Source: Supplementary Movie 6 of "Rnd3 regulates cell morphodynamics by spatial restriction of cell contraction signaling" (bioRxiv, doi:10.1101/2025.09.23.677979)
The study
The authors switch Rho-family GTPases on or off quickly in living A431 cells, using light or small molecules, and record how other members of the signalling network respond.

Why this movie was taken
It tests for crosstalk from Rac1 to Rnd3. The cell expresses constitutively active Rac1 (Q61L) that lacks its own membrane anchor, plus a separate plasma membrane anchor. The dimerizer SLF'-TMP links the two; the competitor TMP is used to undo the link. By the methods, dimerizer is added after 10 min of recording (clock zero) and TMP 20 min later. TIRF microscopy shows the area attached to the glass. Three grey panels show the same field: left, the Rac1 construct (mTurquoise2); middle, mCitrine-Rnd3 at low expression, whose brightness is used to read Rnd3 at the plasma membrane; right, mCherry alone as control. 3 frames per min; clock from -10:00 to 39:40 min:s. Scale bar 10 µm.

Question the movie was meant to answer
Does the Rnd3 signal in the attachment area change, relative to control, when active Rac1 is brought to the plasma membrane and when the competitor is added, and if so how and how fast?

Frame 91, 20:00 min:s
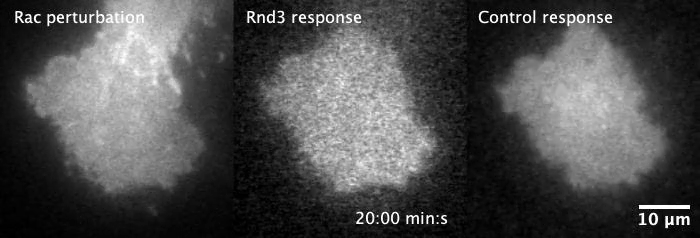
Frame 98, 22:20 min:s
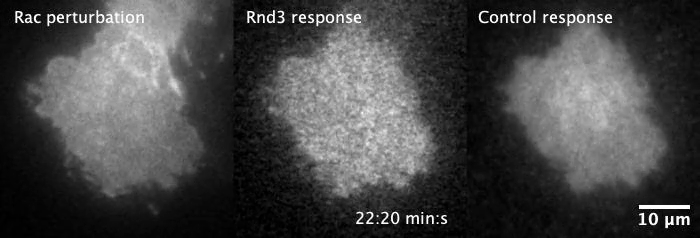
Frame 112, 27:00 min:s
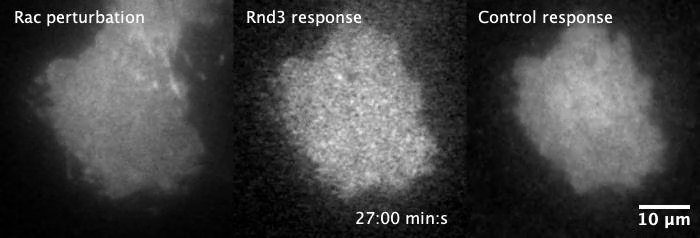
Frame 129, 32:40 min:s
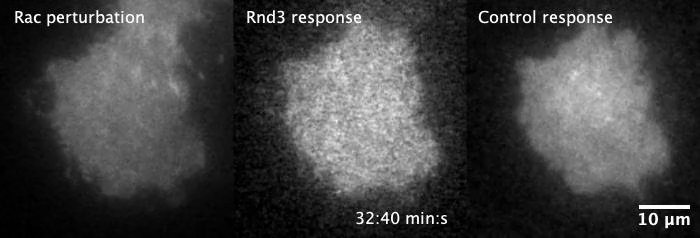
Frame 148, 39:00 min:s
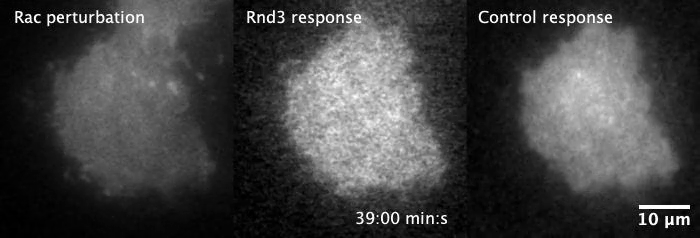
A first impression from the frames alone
Rnd3 returns early after TMP while most active Rac1 is still tethered. Frames and earlier notes: after the shared flash fades by about 20:40, Rnd3 stays about 10% above its pre-TMP level with mCherry unchanged. Rac1 is then down by only about a tenth. Rnd3 is back to baseline by 28:00-33:00, when half or more of the recruited Rac1 remains. During loading, Rnd3 started to fall at only a partial Rac1 gain, so the same Rac1 amount goes with low Rnd3 on the way up and high Rnd3 on the way down. Inference: the path is hysteretic. Possible causes are adaptation, for example a transient Rho/ROCK pulse, a slow negative feedback on the Rac1 output, a small signalling-competent Rac1 pool that TMP releases first, or an effect of the addition itself. The Rnd3 plateau from 08:20 to 19:40 argues against simple adaptation, which would have let Rnd3 recover before TMP.

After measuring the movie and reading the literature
Rnd3 rebounds at drug addition, cause untested
In the one Rac1 cell available, Rnd3 at the membrane rises by about 10% as soon as the releasing drug is added, before tethered Rac1 has left, but the rise is locked to the pipetted addition, is weaker in the paper's 17-cell average, and does not show that the signalling network has memory.

What is missing comes first: no vehicle addition, TMP-only control, graded dose or Rac/PAK reporter exists here, and only one Rac1 dimerizer cell can be measured. The cause is therefore untested.

Active Rac1 drives Rnd3 off the attached membrane. In this cell Rnd3 fell to about 0.87 of baseline and stayed there. At frame 91, the first after TMP, all three channels flashed. Once mCherry was back, Rnd3 stayed 10% higher, well outside the plateau null. Recruited Rac1 was then 104% of its pre-TMP amount, and 95% about a minute later. Rnd3 was near baseline at 28-33 min with 58% of Rac1 left. Release lay above loading in 7 of 7 Rac1 bins. The observation is confirmed for 1 of 1 cells.

The rise is partly patterned. Of 61 regions all rose, by 21% where Rnd3 had been lost most and 5% where it had hardly been lost. The slope on prior loss exceeds all 85 pseudo-events, and Rac1 and mCherry lack it. But the rank correlation is not unique, and after allowing for brightness the pattern is not resolved in the first frame, only from the second onward.

Hysteresis is another matter. Most of the loop comes from one step locked to a pipetted addition. Rac1 has a residual step of about 5%, and the RhoA movie has a smaller Rnd3 step and loop at the same addition, though without the regional pattern. Removing the step nearly closes the loop, but that correction is partly circular. A flat plateau and the ROCK-inhibitor result speak against simple adaptation or a Rho pulse; overshoots in the optogenetic averages speak mildly for a rebound, on drifting baselines. I put an addition effect at about 45%, early loss of signalling-competent Rac1 at 25%, and optics, memory and drift lower.

The paper plots this step in Fig. 3b. Its 17-cell mean in Fig. 3c shows only a small jump and gradual recovery, with a possible loop of a few points, close to the error bars; this counts against generality. The text says 'fully reversible' and does not discuss release kinetics. The nearest papers opened use the same tool or report Rac1/PAK/RhoA hysteresis; neither returned an Rnd3 passage.

Verdict: a real event in one cell, at least partly tied to the addition, cause unknown. It merits a vehicle control, not a claim of memory.

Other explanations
1. Loss of a small signalling-competent Rac1 pool, or Rac1 uncoupled but still in the TIRF field, about 25%. For: spatial reversal; no fall in bulk Rac1 needed. Against: much weaker in the 17-cell mean; no effector readout; in Movie 7 (1 cell) return after light-off starts slowly and peaks near 9% per 20 s, so the frame-91 rise would need near-immediate loss of output.
2. Optical/height change favouring membrane label, about 15%. For: flash, Rac1 residual step, cytosolic mCherry is a poor control for it, all 61 blocks rise. Against: loss-related pattern in Rnd3 only; image sharpness and edge gradients hardly change, no lateral jump.
3. Network hysteresis or adaptation, about 10%. For: in optogenetic means (Figs 3f, 4 'before' curves) Rnd3 often ends about 5-15% above baseline after light-off, which could be a rebound. Against: drifting baselines in the same plots; nearly flat plateau before TMP (0.002/min); rise precedes Rac1 loss; ROCK inhibitor does not block the crosstalk. A simple lag gives the opposite loop (inference).
4. Slow drift, about 5% as main cause. 0.002/min, about 0.04-0.05 over 20 min: contributes to the late loop, not to the step.
5. Saturating dose response alone: rejected, since it gives one curve and late recovery.

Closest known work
Nearest: PMC10724141 (Nanda 2023; passages opened): same laboratory, Rac1Q61L/eDHFR/SLF'-TMP/TMP; TMP reverses phenotypes, volume artefacts in TIRF noted and control-corrected; no Rnd3 passage returned. PMC4802415 (Byrne 2016; passages opened): hysteresis of Rac1/RhoA under graded PAK inhibition; no Rnd3 passage returned and no drug-addition step. PMC3690454 (Riou 2013; passages opened): phosphorylation and 14-3-3 move Rnd3 to cytosol; passages give no release kinetics. Left as new: only that Rnd3 rises before bulk tethered Rac1 falls, in 1 cell. Searches 18-21, 23, 24, 30 found no counterpart, limited to open papers' titles and abstracts.

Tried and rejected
Saturation, defocus, lateral jump: none seen. Background choice: without subtraction Rnd3 is 0.852 plateau, 0.945 after TMP, 1.031 at end; same conclusion. Rim and inner core both step (+12%, +8%). Uniform optical gain as the whole cause: weakened by block slopes. My first-draft statement that unaffected regions gained nothing was an extrapolated intercept; directly measured, they gained 4.8%, so it is withdrawn. First Movie 2 script failed on array size and was rerun.

